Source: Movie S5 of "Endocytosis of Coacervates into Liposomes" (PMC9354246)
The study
A cell-free model system. The authors mix complex coacervates (liquid droplets formed by phase separation) with liposomes, vary the charge of each to tune their attraction, and study how droplets and lipid membranes interact.

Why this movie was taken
It uses the same composition as Movie S4, but with coacervates and liposomes of different sizes. Spermine/polyU (13/1) coacervates, with negative surface charge, were added to positively charged liposomes of POPC with 20 wt% DOTAP and 10 wt% cholesterol in a microchannel. Red (Alexa-647) is coacervate; green (ATTO-488) is liposome membrane, marked by a trace of fluorescent lipid. Single panel, confocal fluorescence, two channels overlaid. The clock (min:s) runs from 00:00 to 02:35, 32 frames, so about 5 s apart; the delay between mixing and 00:00 is not stated. Scale bar 10 µm.

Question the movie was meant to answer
With these droplet and liposome sizes, what happens where coacervates and membrane meet, do the position or shape of either change, and how quickly?

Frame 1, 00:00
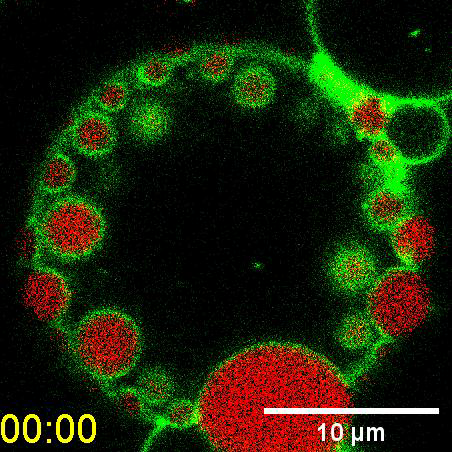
This is a cell-free model of how a membrane takes up a liquid droplet. Spermine, a small polycation, and polyU RNA condense into coacervates that here carry negative surface charge, while DOTAP makes the POPC/cholesterol bilayer positive. Electrostatic adhesion favours spreading membrane over droplet. Bending stiffness, membrane tension and the limited spare membrane area oppose it, so droplet size relative to the liposome should matter. The experiment asks whether droplets stop at the surface, become wrapped or are taken inside.

The movie opens with the interaction well advanced. One giant liposome, roughly 22 µm across, carries many droplets around its periphery, bulging into its lumen. Several smaller ones, about 1.5–4 µm, have lipid signal around their whole outline, consistent with complete or nearly complete wrapping, though one optical section cannot exclude an open neck. Others are only partly wrapped: the membrane lines their lumen-facing side while their outer face looks bare. The largest droplet, about 9 µm, is likewise coated over its inward cap. Lipid-rich patches, some enclosing droplets, lie where this liposome meets its neighbours; they are probably stacked or aggregated membrane. Two hazy, lipid-covered droplets with weaker coacervate signal lie about 3 µm inside the rim. They may already be taken in, or may hang from membrane above or below the section. The central lumen has no coacervate signal, so the droplets show no visible leakage of their labelled contents.

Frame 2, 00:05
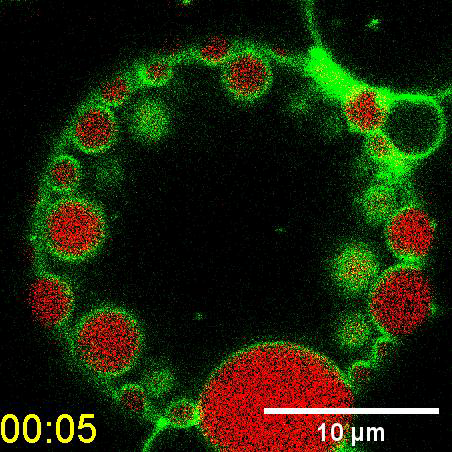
The droplets stay bound but remain mobile, as expected on a fluid bilayer. In five seconds several small ones shift by up to about a micron along or across the rim, and none enters the lumen freely. The larger droplets barely move, probably because of greater drag and crowding.

Some droplets also move relative to the optical section. A top droplet gains coacervate signal and cross-section, while one beside the lipid-rich patch fades to a hazy lipid cap. Neither need have grown or dissolved.

Along the rim near the largest droplet, the membrane now forms two small inward bays around faint coacervates, where it ran smoother before. This could be adhesion-driven wrapping under way, or already indented droplets drifting into the section.

One top droplet that looked encircled now sits at the rim with its outer face apparently bare. Some lipid outlines I read as near-complete wrapping may therefore be sections through the inner caps of partly wrapped droplets.

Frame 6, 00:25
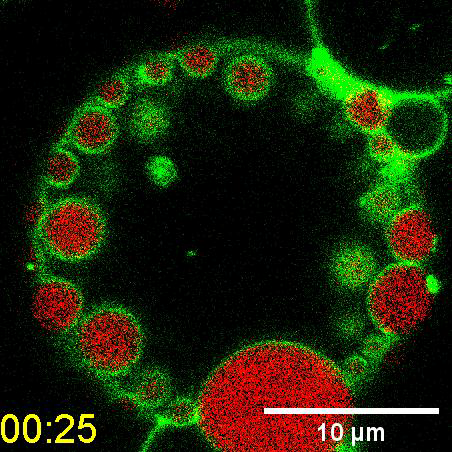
Small droplets shift along the membrane while the largest stays put, and it remains open whether any is being wrapped further. Near the largest droplet, the membrane's two inward bays are replaced within about 10 s by small lipid rings around coacervate. Continued adhesion-driven wrapping would do this, but droplets moving through the section would look similar. The partly wrapped top droplet slides about 1 µm along the rim and settles 0.4–0.5 µm deeper, its lipid outline now almost continuous. A partly wrapped droplet of about 3 µm on the left rim slides some 0.6 µm along the membrane by 00:10 and keeps its bare outer face, so its move is lateral travel rather than uptake. Both stay at the rim. The largest droplet's coated cap does not advance, perhaps because membrane area or tension limits it.

A lipid particle of about 1.7 µm without detectable coacervate enters the section inside the lumen at 00:15, fades and returns some 2.5 µm away. It is probably a free vesicle or lipid aggregate, not a released droplet. Another lipid particle sticks to a large droplet's outer face from 00:15, as expected if that negative surface is still exposed to cationic lipid.

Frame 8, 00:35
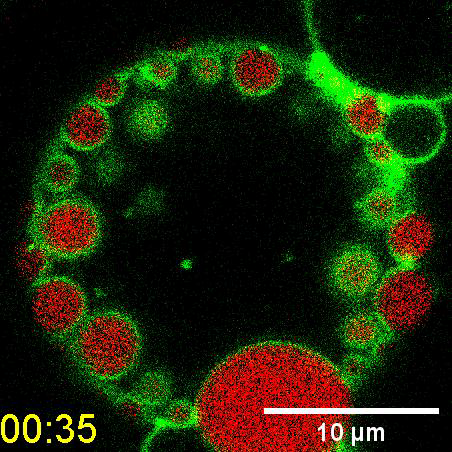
The small droplets keep moving on the membrane, and this interval offers little sign of net uptake. Two top neighbours move in opposite directions. The larger drifts outward by about 0.5 µm while its coacervate profile widens and brightens, as expected when it is cut nearer its middle. Lipid still surrounds it, but its outer side now lies against the rim, apart from a bright lipid spot, so a coat there cannot be told from the liposome's own membrane. The smaller moves inward by about 0.6 µm, dims and gains a complete lipid ring. That fits a section passing nearer its wrapped inner cap and is not evidence of sealing. Beside the largest droplet, one of the two small rings disappears and the other fades as a neighbouring droplet comes into section, so those rings were transient.

On the left rim, a droplet shifts sideways by almost 1 µm and returns by 00:35. A hazy coacervate then appears beside it, outside the membrane, probably drifting into section while only partly engaged. The largest droplet's cap holds. The free lipid particle moves nearly 2 µm in five seconds, then blurs, as expected for something untethered in the lumen.

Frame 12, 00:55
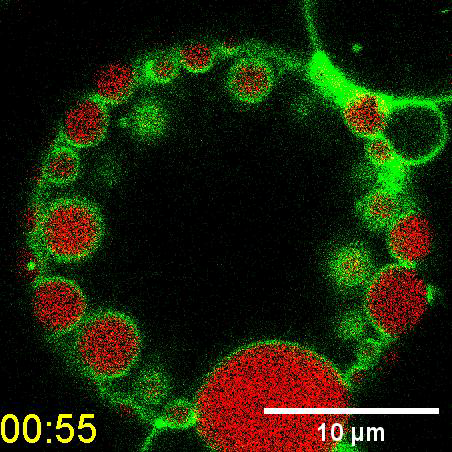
The droplets keep sliding along the fluid membrane, many of them still partly wrapped, with no net uptake evident. Two neighbours at the top switch in opposite directions. The smaller, previously faint and ringed by lipid, moves outward by nearly 0.6 µm by 00:50 and 0.8 µm by 00:55, gains coacervate signal and shows a largely bare outer face. The larger moves inward by about 0.6 µm, mostly in the last five seconds, and dims, with lipid around it before and after. Geometry probably explains both: away from the liposome's equator, a section cuts a droplet's membrane-coated inner cap, giving a dimmer core and complete ring. A ring in one frame is therefore weak evidence of sealing, although the larger droplet has kept its ring at every position so far.

On the upper-left rim, a small droplet leaves the section by 00:45, leaving smooth membrane. By 00:50 a larger coacervate profile occupies the site, its lumen-facing side lined by lipid. It could be the same droplet cut nearer its middle, another sliding in or a fresh arrival; growth is not needed. The largest droplet's cap still does not advance.

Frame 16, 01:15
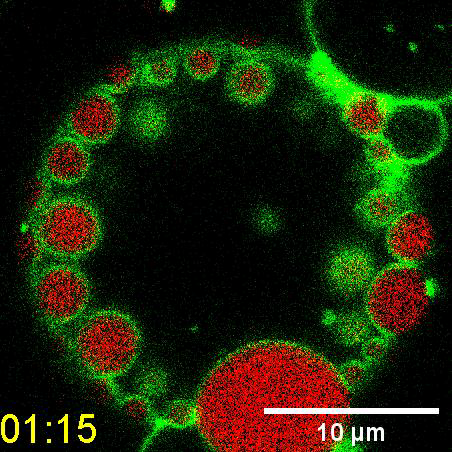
Droplets travel laterally on the fluid membrane, and this is the clearest displacement so far. Three neighbours on the upper-left rim shift in file by roughly 2–2.5 µm away from the top, with most of the lead droplet's move after 01:05. The leader passes the larger encircled droplet on its outer side and fades to a hazy signal, while another coacervate appears where the rear droplet began. The larger encircled neighbour hardly moves, so this is not rotation of the whole liposome; crowding or membrane flow could couple the file, but that is a guess.

As the rear droplet slides inward, its largely bare outer face gives way to a nearly complete lipid outline. Below the larger encircled droplet, the partly wrapped left-rim droplet of about 3 µm also starts to close: it moves some 0.4 µm inward and the lipid-lined share of its outline rises from about 70% to 90%, with a brief reversal at 01:10. Wrapping may be advancing on both, but a small top droplet again turns ringed and dimmer by 01:05, then returns outward and brightens by 01:10, so sliding through the section can mimic it.

The largest droplet's cap stays put, and no coacervate enters the central lumen, where only untethered lipid particles drift through.

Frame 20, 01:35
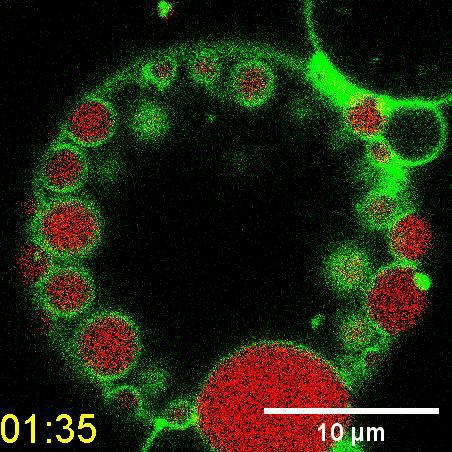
One partly wrapped droplet now becomes fully encircled. On the left rim, lipid closes over the outer face of the droplet of about 3 µm: about 90% of its outline is lined at 01:15 and all of it from 01:25 to 01:35. It sits slightly deeper, with hazy membrane between it and the outside. This is the best candidate so far for wrapping reaching completion. Its coacervate profile dims a little, however, so a section shifting toward its inner cap remains possible, and an open neck out of section cannot be excluded.

Elsewhere the droplets shuffle. In the upper-left file, the two sharper droplets move half a micron or less, and the hazy coacervate behind them leaves the section by 01:20, exposing smooth membrane. Farther down, a coacervate on the outer side of the rim becomes more distinct between two larger droplets, probably by drifting into section while only shallowly engaged. Beside the largest droplet, the small lipid rings fade by 01:25; one returns at 01:30 as an inward bay, then weakens.

The lipid particle on a large droplet's outer face shifts about 0.6 µm and overlaps its edge by 01:30, probably by sliding over the exposed surface. The largest droplet's cap holds, and no coacervate is freed into the lumen.

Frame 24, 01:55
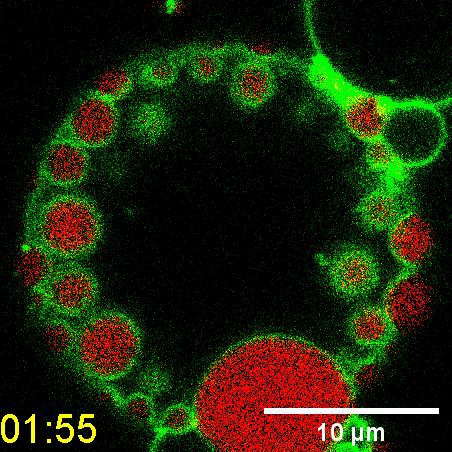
The bound droplets keep exchanging positions along the membrane, with no visible release into the lumen. On the upper-left rim, hazy lipid at 01:45 becomes a distinct coacervate by 01:50, lined by membrane on its lumen side and largely bare outside. A partly wrapped droplet probably slid into section, though fresh docking is possible. A top droplet shifts outward by about half a micron, shows a largely bare outer face until 01:50, then turns dimmer and ringed within five seconds, again reversibly.

The large droplet that carried a lipid particle dims and its profile shrinks, probably as it leaves the section, while a smaller neighbour sharpens. Its particle moves to the outer edge by 01:40 and is gone by 01:50, so sinking in gets no support; it slid out of section or detached.

The largest droplet's cap creeps inward by some 0.3–0.4 µm as its profile widens slightly, so slow advance or a changed section is possible. In the lumen, free lipid particles come and go without detectable coacervate.

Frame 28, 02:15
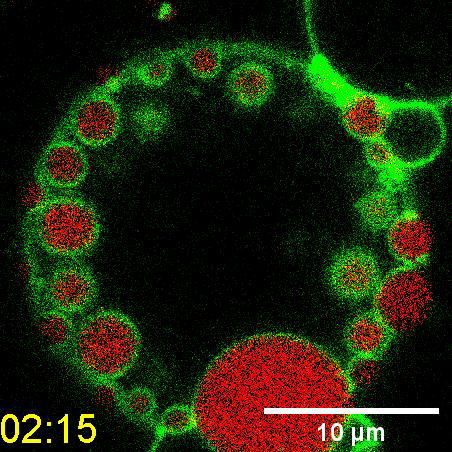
The liposome's bound droplets keep redistributing along the membrane, again without net uptake. Between the largest droplet and its small encircled neighbour, the rim ran fairly smoothly at 01:55. A coacervate just outside then becomes more distinct from 02:00, and membrane arches over its lumen-facing side. This resembles the earlier transient bays, so a partly wrapped droplet sliding into section fits better than fresh engulfment.

The neighbouring large, partly wrapped droplet extends its profile inward by about 0.5 µm, mostly by 02:00, and sharpens by 02:15, probably because it is cut nearer its middle. On the left rim, one outer coacervate leaves the section by 02:05 while another becomes distinct farther up by 02:10.

The largest droplet's cap advances no further than about 0.1 µm, weakening the case for slow uptake. In the lumen, a lipid-filled body of nearly 2 µm moves about 1.3 µm between 02:05 and 02:10, then leaves focus. It shows no detectable coacervate, so it is probably a free multilayered vesicle or aggregate.

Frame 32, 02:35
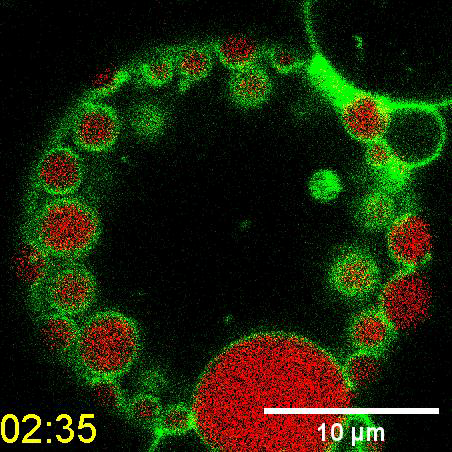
The liposome ends the movie crowded with droplets, some fully encircled in section and others partly wrapped, with no visible release into the lumen. The left-rim droplet that closed earlier stays ringed throughout, about 1 µm or more deeper than at 00:00, so its change has not reversed as the small top droplet's did repeatedly. Its core is dimmer and narrower, so displacement through the section still cannot be excluded.

At the top rim, a coacervate appears faintly outside by 02:20 and sharpens by 02:25. By 02:35 it sits about 0.2 µm deeper, its lumen side lined by membrane and its outer face largely bare. A smaller one beside it shows a similar bay. Fresh wrapping is possible, but a coacervate came and went near this site around 02:05, so sliding into section fits too. An outer left-rim coacervate vanishes while another sharpens farther down.

In the lumen, a coacervate-free lipid body touches an encircled droplet's profile at 02:20, then reappears, if it is the same one, about 3.6 µm away by 02:30. Not sticking would fit a droplet masked by cationic membrane. The largest cap holds. Most wrapping preceded recording, and partial wrapping persists on others, limited perhaps by membrane area or tension. Close neighbours never visibly merge, probably because membrane separates them.

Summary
In this cell-free system, attraction between the negative spermine/polyU droplets and the cationic DOTAP membrane drives wrapping, while bending stiffness, tension and spare membrane area probably set its limit. At 00:00 a giant liposome of about 22 µm already carried droplets of about 1.5–9 µm bulging into its lumen. Some were lined by membrane only on the lumen side. Two of about 3.5 µm and a smaller one at the top kept lipid around a coacervate core throughout, so they were probably completely or nearly completely wrapped.

The clearest lasting change was on the left rim. A droplet of about 3 µm had lipid around just over half its outline at 00:00, began closing around 01:05, was fully encircled by 01:25 and stayed so to 02:35, ending over 1 µm deeper. Its core also dimmed and narrowed, so movement through the section may contribute.

Most other change was redistribution. Small droplets slid along the fluid membrane, up to 2–2.5 µm by 01:15, and several gained and lost rings reversibly. The largest droplet's cap crept inward by about half a micron, nearly all after 01:35, while nearby profiles also changed, so a shift of liposome or section is possible. No droplet visibly reached the central lumen, merged or leaked.

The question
The movie answers this partly. Where the two meet, the membrane bends inward around droplets, which stay round. Wrapping ranges from partial to apparently complete, with no simple size rule: mid-sized droplets stay ringed, while many smaller ones and two larger neighbours on the right rim show bare outer faces. Other work on condensates and giant vesicles finds that spare membrane area and relative size decide between partial and complete engulfment (PMC11187966). Positions change by microns within seconds. Most wrapping preceded recording, but the left-rim droplet went from largely open to fully ringed in about 20–30 s, if that is true wrapping. In companion Movie S4, with the same composition, a docked droplet of similar size is ringed inside the rim about 10 s later and also stays near the rim, so staying there does not rule out uptake. One optical section cannot show whether necks have closed.

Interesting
1. Coacervates sit within the lipid-rich junction between liposomes in all frames. Negative droplets might glue cationic liposomes together, though stacked membrane could do so alone. Confidence is low to moderate. Test: compare liposome clustering with and without droplets, or at higher salt.

2. Close neighbours never visibly fuse, although liquid droplets often coalesce on contact. Intervening membrane probably shields them; surface charge could contribute. Confidence is moderate. Test: dissolve the lipid with mild detergent, after checking that it spares coacervates, or push bare droplets together with optical tweezers.

3. Ringed droplets behave differently. The small top droplet's ring opens and closes repeatedly, whereas the left-rim droplet's ring, once complete, persists for over a minute. A persistent ring may mark finished wrapping, and a flickering one a partly wrapped droplet moving through the section. Confidence is moderate in the difference, lower in its cause. Test: track droplets in fast z-stacks, and bleach the membrane coat to see whether lipid still exchanges through a neck.

